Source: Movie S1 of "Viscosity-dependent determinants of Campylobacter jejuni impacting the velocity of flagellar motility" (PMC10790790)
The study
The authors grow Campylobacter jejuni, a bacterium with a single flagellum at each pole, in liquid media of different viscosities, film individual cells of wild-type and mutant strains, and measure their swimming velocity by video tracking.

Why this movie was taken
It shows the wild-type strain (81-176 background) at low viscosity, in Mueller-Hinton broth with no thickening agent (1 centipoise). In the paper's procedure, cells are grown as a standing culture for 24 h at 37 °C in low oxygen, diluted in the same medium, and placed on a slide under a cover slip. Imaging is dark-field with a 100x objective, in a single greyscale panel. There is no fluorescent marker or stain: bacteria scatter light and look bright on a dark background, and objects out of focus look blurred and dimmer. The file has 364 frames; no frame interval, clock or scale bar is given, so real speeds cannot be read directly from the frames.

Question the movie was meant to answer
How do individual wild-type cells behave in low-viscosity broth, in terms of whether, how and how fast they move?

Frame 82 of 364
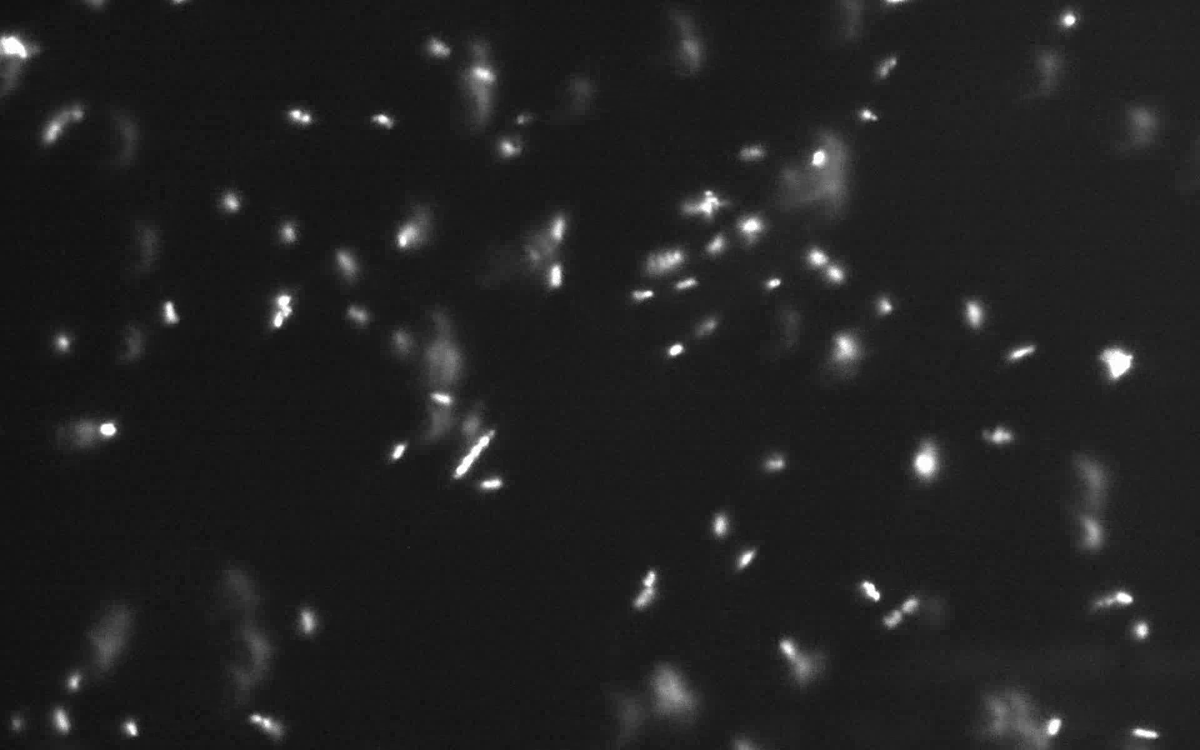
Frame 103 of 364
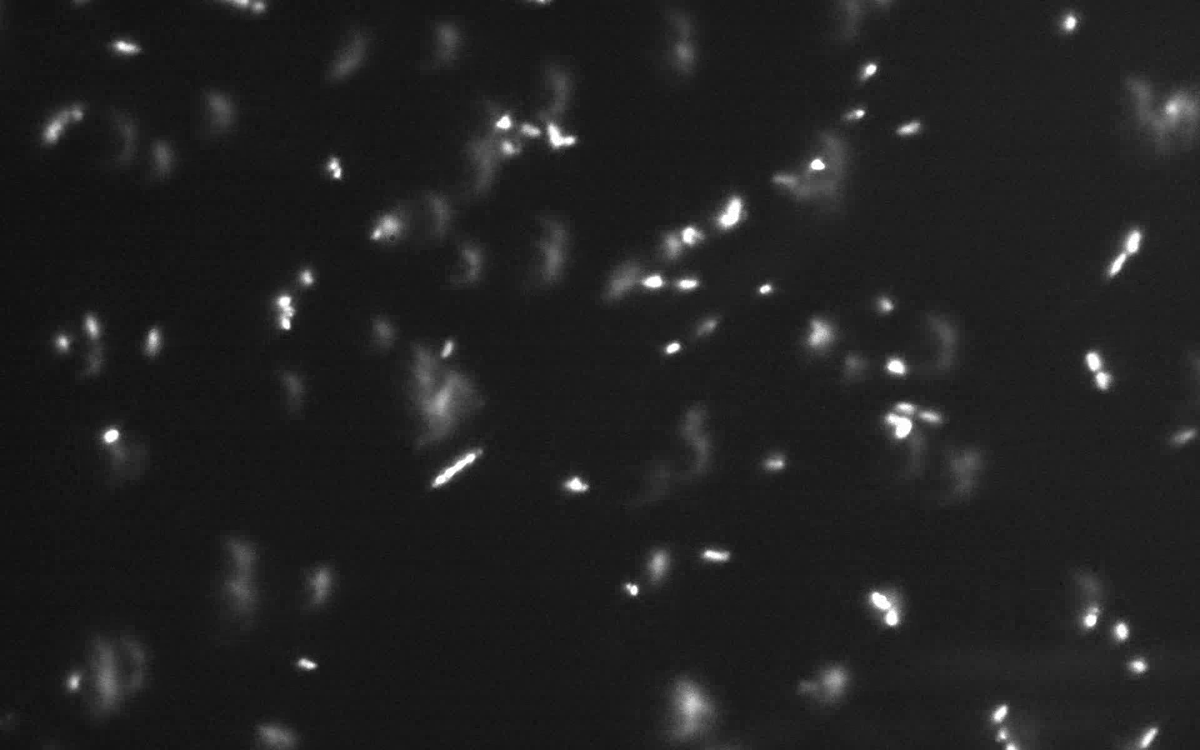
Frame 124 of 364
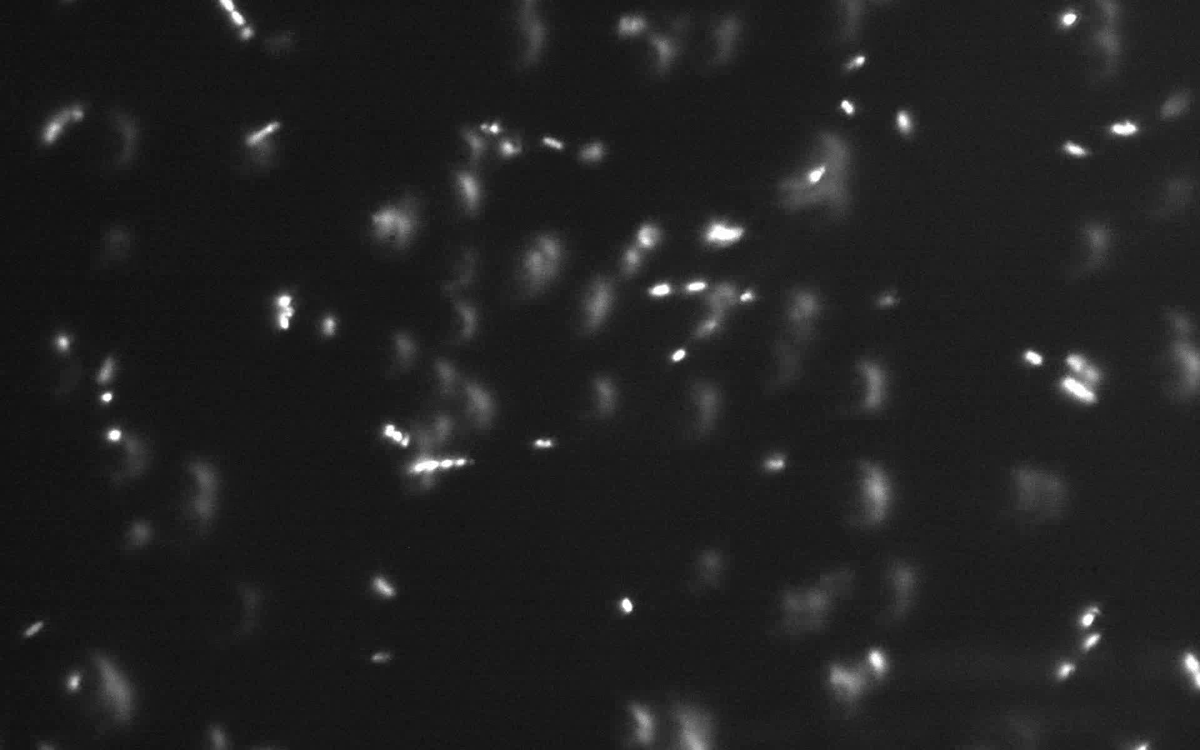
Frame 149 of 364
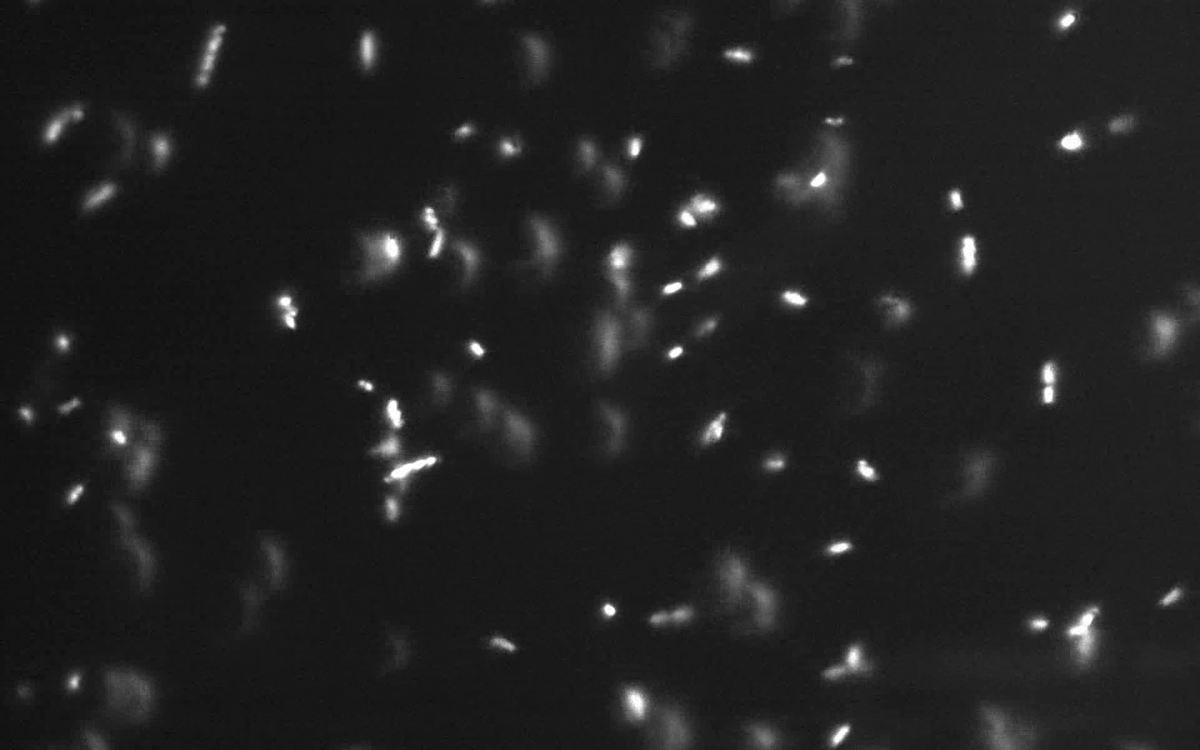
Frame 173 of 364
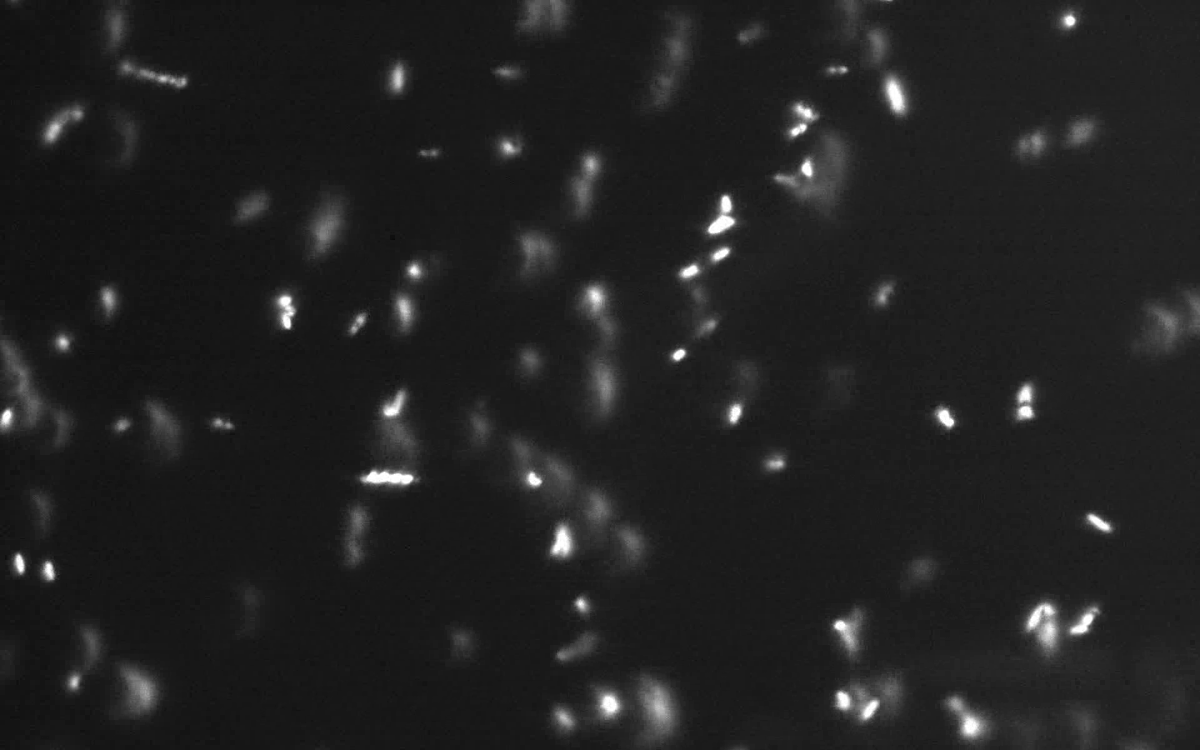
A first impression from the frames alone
Attached cluster switches from still to steady one-way rotation, then stops on contact. Frames: the cluster holds its orientation for about 90 frames, turns in one sense at about 18 frames per turn for a little over three turns, and stops near frame 157 as a swimmer reaches it. Thermal motion would not give sustained one-way rotation. Inference: a pinned cell driven by its own flagellum turns on and off. The stop could be mechanical jamming, a load- or contact-dependent motor response, or coincidence. Motor output responding to surface contact is known in other bacteria. Here there is one event, so contact dependence is not established.

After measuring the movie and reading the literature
Pinned bacterial clump spins, then changes shape and stops
One small clump of Campylobacter turned steadily a little over three times about a fixed point and then stopped in the same frame that its shape opened out; no swimmer was seen arriving, so ordinary release and jamming explains it at least as well as a response to touch.

What cannot be tested comes first: this is one clump with one start and one stop, without depth, visible flagella or mutant controls. The cause of either change is untested.

The turning itself is real. From frame 96-97 to 156-157 the clump makes a little over three clockwise turns about a pivot fixed within a pixel. Such steady motion is not thermal, and a flagellum of a member cell is the likely drive (inference). The file skips one captured frame in about ten, which explains apparent speed steps; the true period is about 19 captured frames.

Two parts of the description fail. The clump was not still for 90 frames: it swung and changed shape until about frame 40, then sat rigid (SD 2 degrees). Rigidity fits being held at more than one point, so losing one hold would give a sudden start; a motor switching on would look alike.

Nor is a swimmer seen arriving at the stop. At 157 the compact body opens into two lobes. The light test detects a real swimmer that overlapped at 147-150 (up to +33k, SD 7k) but finds no gain at 151-157. This favours a member cell opening out. Against it, light rises at 160 and again at 171-189, which focus, a neighbour or a newcomer could cause, and the two rotation measures disagree for 151-157. Arrival from another depth therefore remains a fair rival, and it too would be mechanical. The lobes then swing back and settle.

Contact as a signal has counts against it. One swimmer overlapped this clump at 145-150 and rotation continued. In Movie S2 one wild-type cell pinned at 40 cP turned about 24 times; none of 18 scorable overlaps, of 19, stopped it (16 by tracker, 2 by eye). These are overlaps in projection, on one cell at another viscosity, so they weaken the idea without excluding it. Of five other movies, S2 alone has a pinned rotator; none shows a start and stop.

The source paper plots swimming speed; six figures that include wild type at 1 cP and the supplement do not show rotating clumps, and none of the text passages read mentions them. The nearest opened paper reports Pseudomonas stopping rotation minutes after attachment. C. jejuni cells can link by flagella. What remains is a single unexplained stop with an ordinary mechanical account, and no claim about motor control follows.

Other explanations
1. A swimmer arrives from out of focus at 155-157 and jams the clump mechanically: about 22%. For: a separate oval body at 157-160; blob wider at 155-156; flux rise at 160 and 171-189. Against: no blurred approach in 150-156; no gain at 151-157. Still mechanical.
2. Motor pause, switch or general load-dependent stop coinciding with the shape change: about 9%. For: abrupt on and off, reverse swing. Against: the reverse swing decays; shape changes in the same frame. Not testable from one clump.
3. Contact-triggered motor response: about 2%. Against: 1 of 1 earlier overlap of this clump (145-150) did not stop it; 0 of 18 scorable overlaps stopped the S2 rotator. All are overlaps in projection; S2 is one cell at 40 cP.
4. Dragging by a neighbour for the whole spin: under 2%. The onset neighbour was gone by about 118 while rotation ran to 156. It may have helped the start.
5. Brownian motion or video artefact: excluded for the rotation; frame skipping explains the apparent speed steps.

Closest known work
Nearest opened: PMC6855561 (passages). Pseudomonas aeruginosa tethered by flagellin antibody stop rotating within minutes of surface attachment, needing FlhF and FimV. Same: a rotating attached cell stops. Differs: species, minutes, populations and mutants, surface not neighbour. What is left as new: only one start-stop record in a C. jejuni clump, cause unknown.
PMC7332011 (passages): C. jejuni flagellar wrapping and reversal, occasional paralysed flagella, linear swimming chains; free-swimming cells.
PMC4519771 (passages): C. jejuni mutant cells joined by flagella and still motile; makes a flagellum-linked clump plausible; no pinned rotation in passages read.
PMC9665402 (passages): CheO and directional switching in C. jejuni; no tethered-cell stops in passages read.
Not opened, abstracts only: PMC9198570, Rhodobacter single flagellum that stops and restarts; PMC10381017, E. coli tethered motors stalled by silver.
Rotation of tethered bacteria about a fixed pivot is established knowledge.

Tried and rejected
A spectral survey for rotators did not rank the known event, so it was discarded. A centroid-winding detector ranked it first in the main movie; two other main-movie hits inspected, (500,248) and (816,148), were passing or blurred bodies; the remaining low-ranked hits were not inspected. A fixed-window track of the S2 rotator mixed in neighbours; a drift-following track replaced it. Its low rates at about frames 28-45 and 107-125 are tracker failures: the cell is back at its top position at 22, 34, 47 and 109, 121, 131. The raw saturated-flux comparison mixed two measures; a check replaced it with one measure and a positive control. The Movie S5 orbit drifts and is not used as a pinned control.

